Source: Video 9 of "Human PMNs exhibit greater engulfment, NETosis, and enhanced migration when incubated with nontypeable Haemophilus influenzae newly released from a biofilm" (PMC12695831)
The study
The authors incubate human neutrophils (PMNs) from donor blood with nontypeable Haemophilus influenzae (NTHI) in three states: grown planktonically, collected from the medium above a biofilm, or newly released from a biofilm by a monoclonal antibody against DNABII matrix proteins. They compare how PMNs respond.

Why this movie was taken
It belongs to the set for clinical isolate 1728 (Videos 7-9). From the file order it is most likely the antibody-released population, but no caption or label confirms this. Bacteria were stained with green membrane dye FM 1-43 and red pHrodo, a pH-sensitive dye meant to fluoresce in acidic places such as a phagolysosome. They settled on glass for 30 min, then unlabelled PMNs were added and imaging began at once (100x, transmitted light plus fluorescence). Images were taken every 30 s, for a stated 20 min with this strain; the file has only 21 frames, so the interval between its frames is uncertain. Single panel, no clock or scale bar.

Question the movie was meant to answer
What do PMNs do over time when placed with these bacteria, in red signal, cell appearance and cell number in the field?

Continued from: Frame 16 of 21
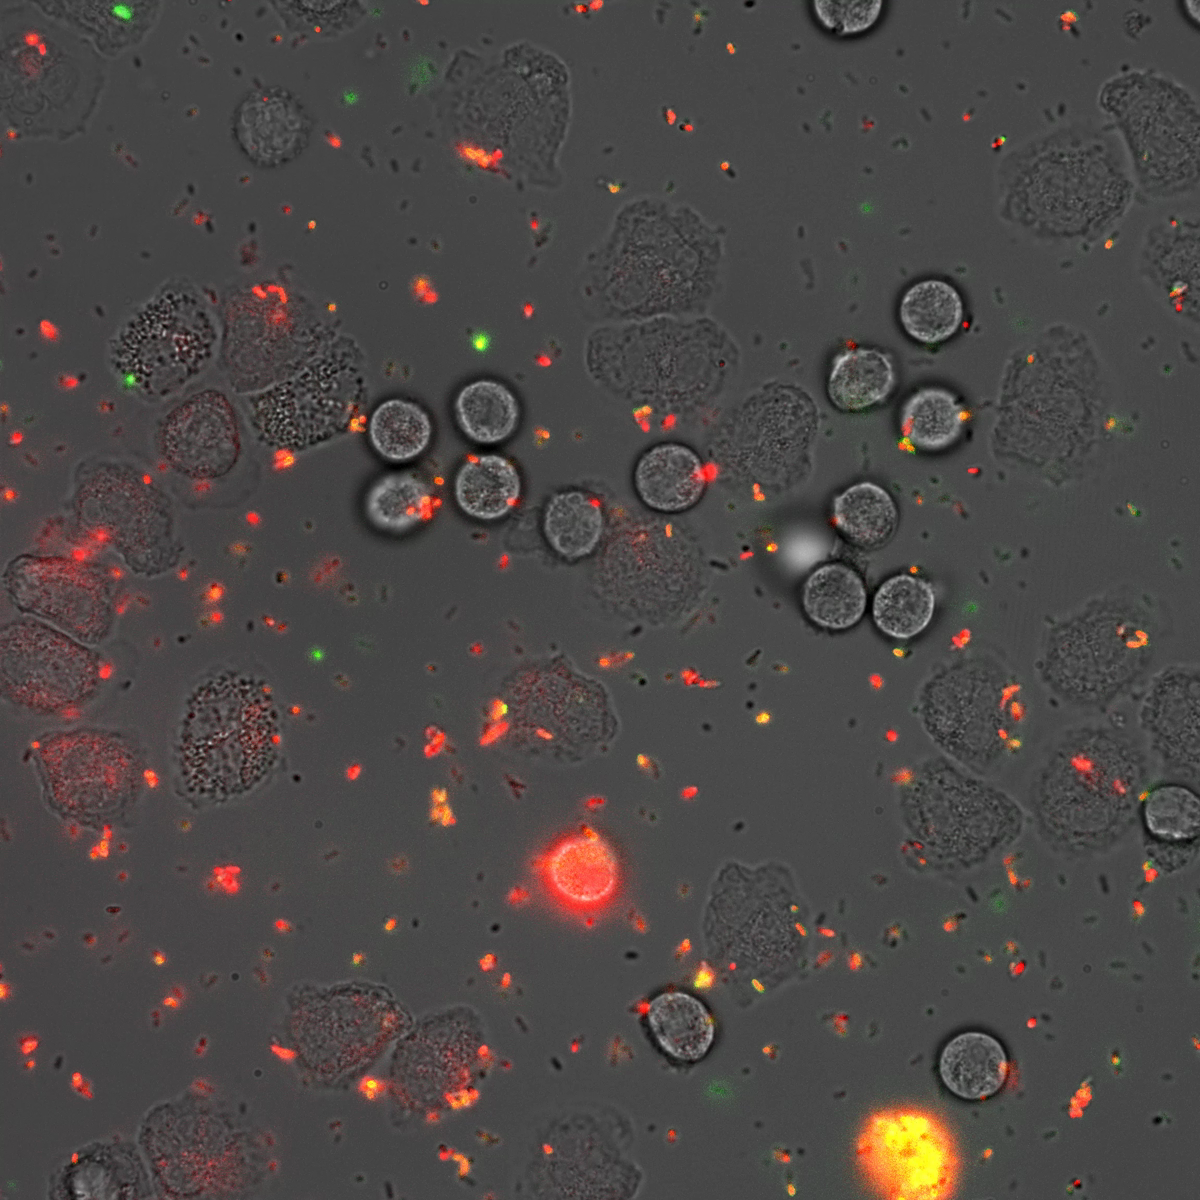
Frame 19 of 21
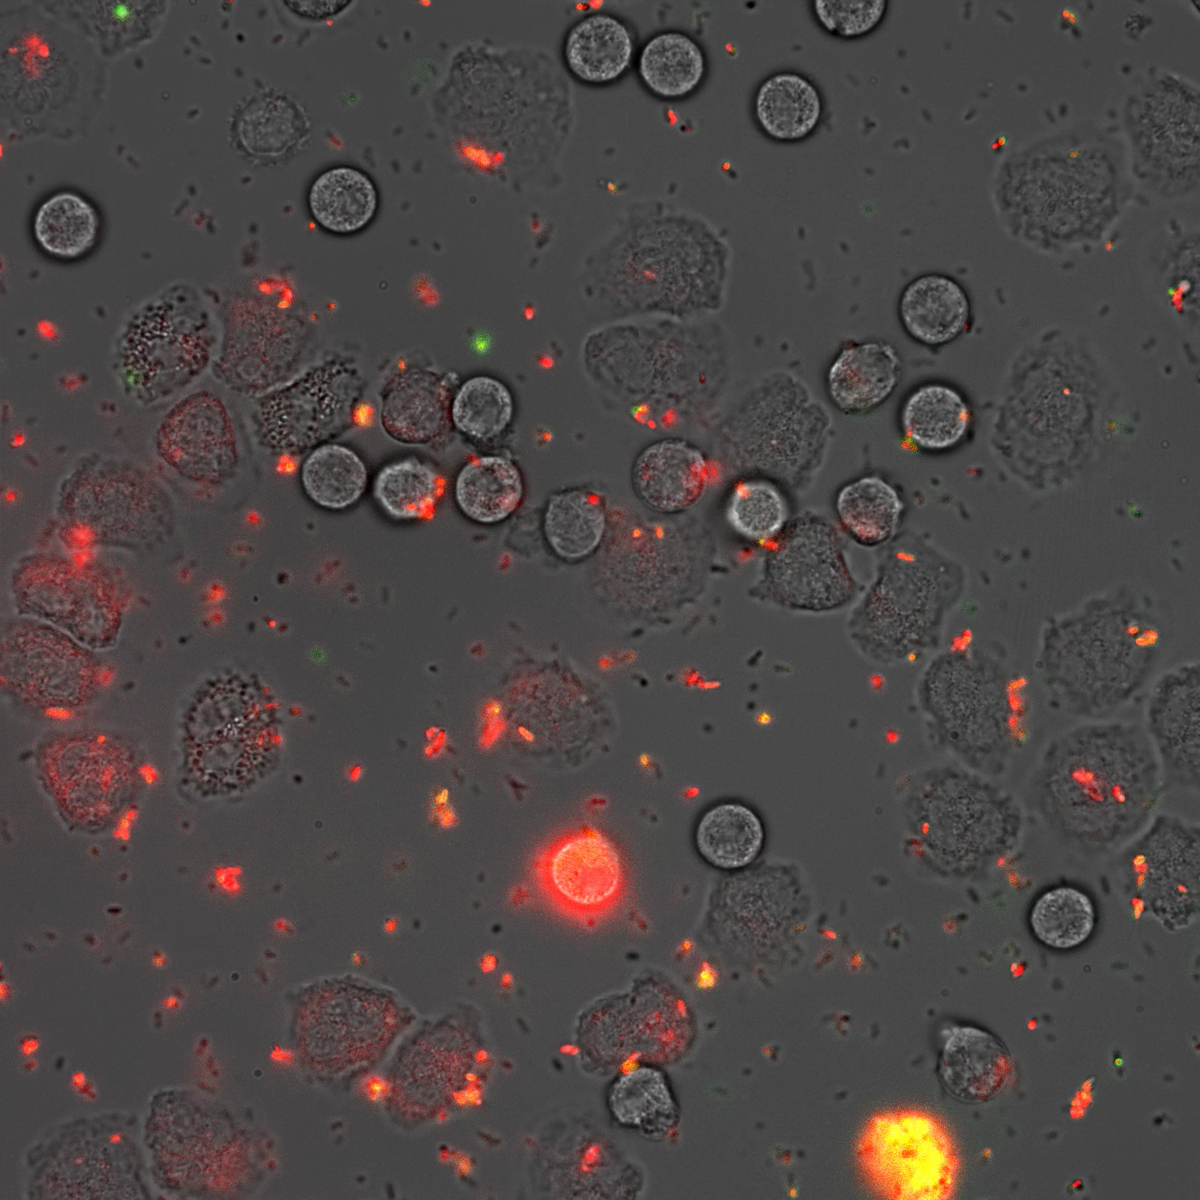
Several long-rounded neutrophils now commit to spreading, so roundness was a delay for them and not a lasting state. Two adjacent cells flatten one after the other: the first is already broadening while its neighbour is still a sphere, and the neighbour extends a ruffled skirt one frame later. A member of the central group and at least two more round cells elsewhere also flatten. Another pushes out a single protrusion opposite its labelled side, probably local actin assembly as it polarizes. Fresh arrivals bring the total to just over 60, nearly 40 of them flat.

The single rod inside one flat cell moves about a third of a round-cell diameter toward the margin while bacteria on the glass do not, so it is coupled to the cell, inside it or on its surface. In another flat cell, rods remain near the centre and stay sharp after most glass-bound singles have blurred.

One newly spread cell acquires grainy red haze within about two frames. Haze still favours cells on one side of the field, so uneven red detection or stray fluorescence probably contributes.

The brightly filled cell remains round. It contains a smooth region with little granular FM 1-43 texture, possibly its nucleus, favouring whole-cell staining after membrane damage.

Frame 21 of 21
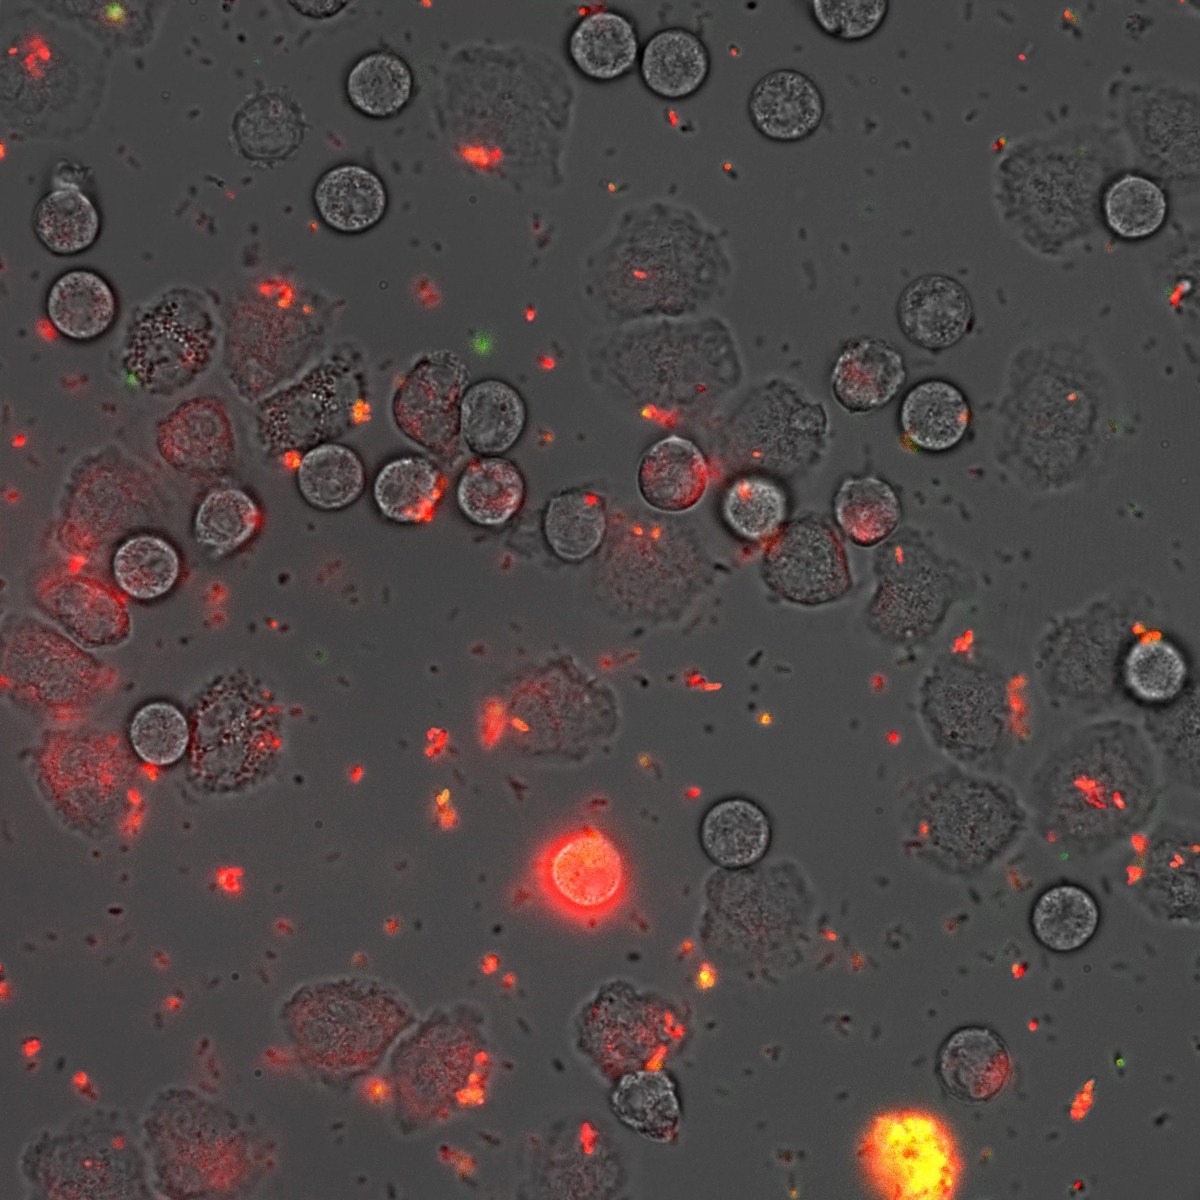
Spread neutrophils can reshape and pull back: a broad, hazy cell beside the left-hand group contracts into a compact oval, probably by actomyosin contraction. Its haze looks stronger, but red signal around it was already rising steadily before the contraction, so concentration of existing label cannot be the whole cause. Another neutrophil has lost the protrusion I linked to polarization, so that was transient.

About seven more cells land, bringing the total to nearly 70. One is caught above a coarse-granuled cell and comes to rest beside it, so gravity explains much of the accumulation; chemotaxis is not shown. Two still-round newcomers on the hazy side show red grain within one frame of landing. In companion Video 7 of this isolate, where few bacteria are red at all, a round cell and several flat ones on the same side also develop red grain, though more weakly. Haze is therefore poor evidence of phagocytosis.

The brightly filled cell never spreads. Many free bacteria remain on the glass, now out of focus. Rods within flat cells stay bright and fairly sharp, so they probably lie in or on the cells. The movie therefore shows accumulation, spreading and gathering of bacteria by neutrophils, with probable but unproven engulfment, and no evidence of killing or acidified phagosomes.

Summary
Neutrophils settle onto a bacterial lawn, adhere, and switch individually from spheres to thin sheets, probably through integrin-triggered actin assembly. If 21 frames span the stated 20 min, each is about 1 min; at 30 s, the movie lasts only 10 min. Eight round cells at frame 1 became about 25 by frame 7 (~6 min), 15 of them flat, 48 by frame 13 (~12 min) and nearly 70 at the end. Late arrivals remain largely round. Spreading takes one or two frames, but its delay varies widely.

From about frame 5, spread cells move bacteria. Rods at one margin blur and vanish into the cell outline, then collect as discrete rods near another margin or inside the cell (frames 8 to 16), while free bacteria stay in place. Grainy red haze appears separately by frame 10 (~9 min) and rises to the end, mainly in cells on one side of the field. One neutrophil, unlabelled while settling, fills with red within one frame of landing and never spreads; it is probably damaged. A second bright body is probably a bacterial aggregate.

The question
The movie answers this partly. Neutrophil number rises eight- to ninefold (frames 1 to 21), mostly by settling; chemotaxis is not shown. Cells change from refractile and round to flat and granular, clearly by frame 7. Red signal is confined to bacteria at first, then becomes cell-associated as gathered rods (from frame 7), haze (frame 10) and whole-cell filling of one cell (frame 12).

Engulfment is probable for some rods: they move with cells, and late in the movie they stay sharp after most single bacteria on the glass have blurred under a rising focus. That argues for a place in or on the cell, not beneath it, but does not separate inside from surface-bound. Acidification and killing are not shown. Free bacteria are already red, and human neutrophil vacuoles can stay near pH 9 for 20-30 min after uptake (PMC4401748), so red signal here is not a phagolysosome report.

In companion Videos 7 and 8 of the same isolate, neutrophils also spread and gain haze, with about a dozen and roughly 30 cells at the end. Their bacterial states are unlabelled and cell loading is unknown, so none of the difference can be credited to antibody release.

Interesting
First, at least four flat cells appear to sweep bacteria from one edge to another. Surface-bound bacteria may ride rearward cortical flow before, or instead of, engulfment. Confidence is high that the bacteria move with the cells, low about inside or outside; confocal stacks with inside/outside staining and cytochalasin D would separate these.

Second, haze depends on where a cell lies. Most flat cells on one side gain it while those on the other stay nearly dark, and Video 7 shows the same side bias although few of its bacteria are red. Autofluorescence, dye transfer or uneven red detection probably contributes; unstained bacteria and flat-field controls would test it. The fading of free bacteria is mostly focus: their spots widen as they dim, and in Video 8, which is still in focus at the end, they stay bright.

Third, a few cells with coarse refractile granules, probably eosinophils, spread among the neutrophils and carry red grain by frames 16 to 21. I am fairly confident of their identity, much less of uptake; Siglec-8 staining and repeating with purified neutrophils would help.

